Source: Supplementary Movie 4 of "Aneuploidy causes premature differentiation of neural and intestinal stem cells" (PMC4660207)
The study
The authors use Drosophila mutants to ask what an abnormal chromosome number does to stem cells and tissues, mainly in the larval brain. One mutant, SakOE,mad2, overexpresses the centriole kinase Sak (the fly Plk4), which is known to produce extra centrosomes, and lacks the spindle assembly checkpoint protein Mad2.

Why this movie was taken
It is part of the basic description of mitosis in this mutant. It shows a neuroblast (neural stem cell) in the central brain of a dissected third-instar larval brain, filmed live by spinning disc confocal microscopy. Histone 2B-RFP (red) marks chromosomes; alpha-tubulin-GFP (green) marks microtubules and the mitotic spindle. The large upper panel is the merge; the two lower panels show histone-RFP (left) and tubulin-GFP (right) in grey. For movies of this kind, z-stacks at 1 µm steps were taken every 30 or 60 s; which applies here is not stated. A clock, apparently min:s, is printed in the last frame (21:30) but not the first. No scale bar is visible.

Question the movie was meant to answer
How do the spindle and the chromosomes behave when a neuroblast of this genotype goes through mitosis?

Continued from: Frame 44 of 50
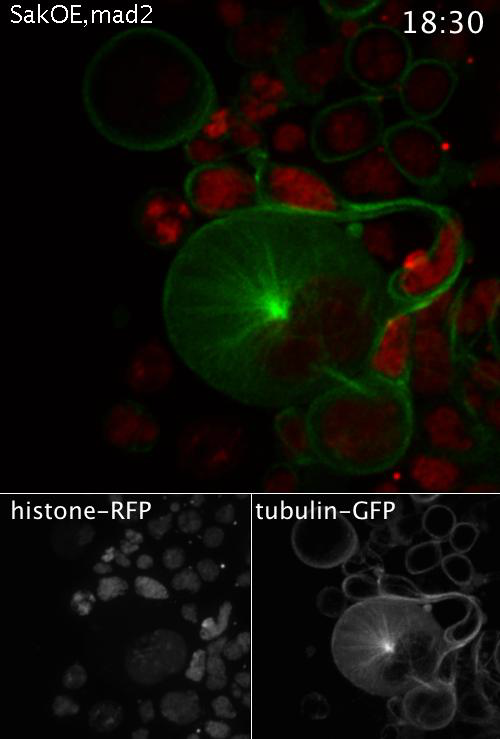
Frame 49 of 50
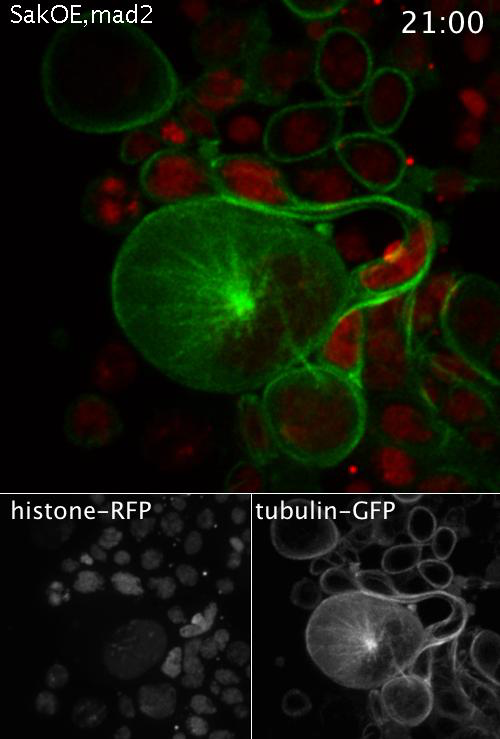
The neuroblast remains in early interphase with a single, still bean-shaped nucleus wrapped around its aster. Histone-RFP continues to fill one unbroken compartment. Tubulin-GFP still divides the region into two darker lobes at 21:00, with fine microtubules running between them toward the junction with the small daughter. They disappear from view at 20:30 only when tubulin-GFP dips in every cell, and probably lie over the nuclear surface, or in a groove, rather than inside it. Nuclear growth is too small to distinguish from a focal change.

The aster keeps one centre against the nucleus, so any surplus centrosomes there still act together. It looks broader at 21:00, but that follows the rebound from the 20:30 dip, so growth is uncertain.

Between the daughters, the midbody rod persists and by 20:30–21:00 is crossed by a second strand. That strand appears continuous with the microtubule-rich edge of the elongated neighbouring cell, so it probably marks that cell's border meeting the junction rather than a remodelled midbody. Abscission remains unresolved.

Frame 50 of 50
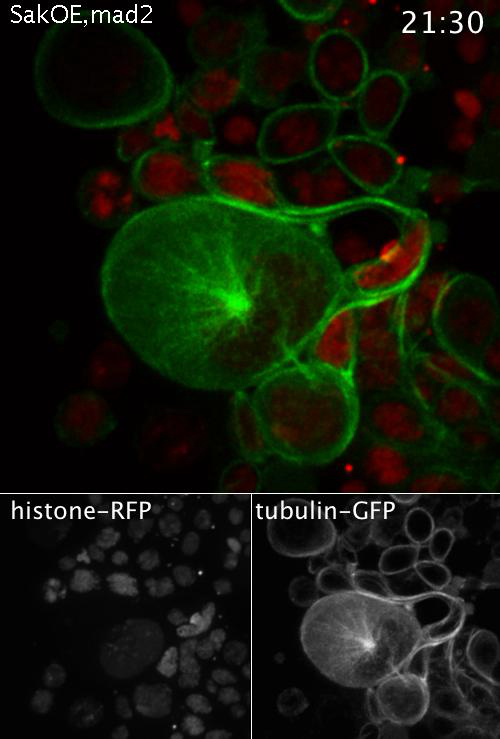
The neuroblast stays in early interphase with little real change over these 30 s. Its aster keeps one centre against the nucleus. Fine microtubules still run over the nucleus between its two tubulin-poor lobes, while dim histone-RFP fills one continuous compartment, as expected for strands on the surface of a single indented nucleus. The rod between the daughters, crossed by the neighbour's border, persists, so abscission remains unresolved.

Overall, this neuroblast turned more than a dozen asters into an essentially bipolar spindle in the roughly 7.5 min between envelope breakdown and anaphase, then divided asymmetrically. Wild-type neuroblasts leave mitosis about 6–7 min after breakdown (PMC4660220), so this cell needed little extra time. Clustering was therefore sufficient here without Mad2, although incomplete: one aster was left beside the spindle, anaphase probably began with a chromosome off the plate, and some chromatin trailed. No lost chromosome is visible, but the daughters' chromosome numbers cannot be counted, and one cell cannot show how often errors occur.

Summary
This neuroblast gathers many microtubule-organizing centres into an essentially bipolar spindle and divides asymmetrically. In prophase and at entry into prometaphase, more than a dozen tubulin-GFP asters surround condensing chromosomes. The nuclear envelope becomes permeable at about 00:00, and by 01:30 the asters send fibres toward the chromosomes. They join into a connected multipolar lattice by 03:00, one end focuses by about 04:00, and the other tapers by 06:00, probably through minus-end motors such as Ncd and dynein. The spindle also turns, carrying its chromosomes, which form a plate by 07:00 with one still near a pole. Anaphase probably starts at 07:30 and is clear by 08:00–08:30. One side aster remains outside the two poles, and trailing chromatin mostly rejoins the main masses. Furrowing from 09:30 separates a large cell from a small one. Both rebuild nuclei by about 14:30; the large cell's single nucleus grows into a bean shape around one dominant aster, which persists to 21:30. Abscission is unresolved.

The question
For this cell, the movie answers the question fairly clearly for the spindle but only partly for the chromosomes. The spindle begins multipolar (03:00, frame 13), becomes essentially bipolar (06:00–07:30, frames 19–22), and supports a two-way anaphase (08:00–08:30, frames 23–24). Clustering is incomplete because a side aster persists, but no third chromatin mass forms. The chromosomes congress imperfectly: one off-plate chromosome joins the band late, another stays near a pole and merges with that pole's mass, and some chromatin trails before mostly rejoining (frames 19–27). No chromosome is visibly lost, but without counts or kinetochore markers, accurate segregation cannot be shown. In the authors' other movies, anaphase comes about 8 min into the clock in wild type and about 7 min with Sak overexpression alone, so mitosis was not obviously shortened or prolonged here. Another neuroblast of this same genotype instead stayed multipolar and pulled its chromatin three ways, so success varies. Single cells cannot give an error rate, or separate the effect of extra centrosomes from that of losing Mad2.

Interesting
First, the chromosomes look too numerous for a diploid, and a giant cell with a large chromatin mass lies nearby. Both may be polyploid after earlier failed divisions; another movie of this genotype shows a cell failing cytokinesis and ending with two nuclei, so the route exists. The neuroblast's own size is weak evidence, since neuroblasts are normally large. I am only moderately confident; chromosome FISH or DNA measurement, with long-term filming of earlier divisions, would test this.

Second, the spindle turns by tens of degrees while its poles are focusing (mostly 04:00–07:30), and division is still asymmetric. Surplus asters may delay alignment, with cortical polarity correcting it later. The turn is fairly certain, its cause is not; imaging aPKC or Pins with the spindle, and depleting Mud or dynein, would test it.

Third, the large daughter keeps one dominant aster while the small daughter shows none obvious, as in the wild-type movie. In the movie with Sak overexpression alone, the neuroblast instead keeps several separate foci after division. Surplus centrosomes here may be clustered and jointly active on one side, or only one may be active. The asymmetry is clear, the centriole number unknown; centriole and centrosomin markers, followed into the next mitosis, would distinguish these possibilities.

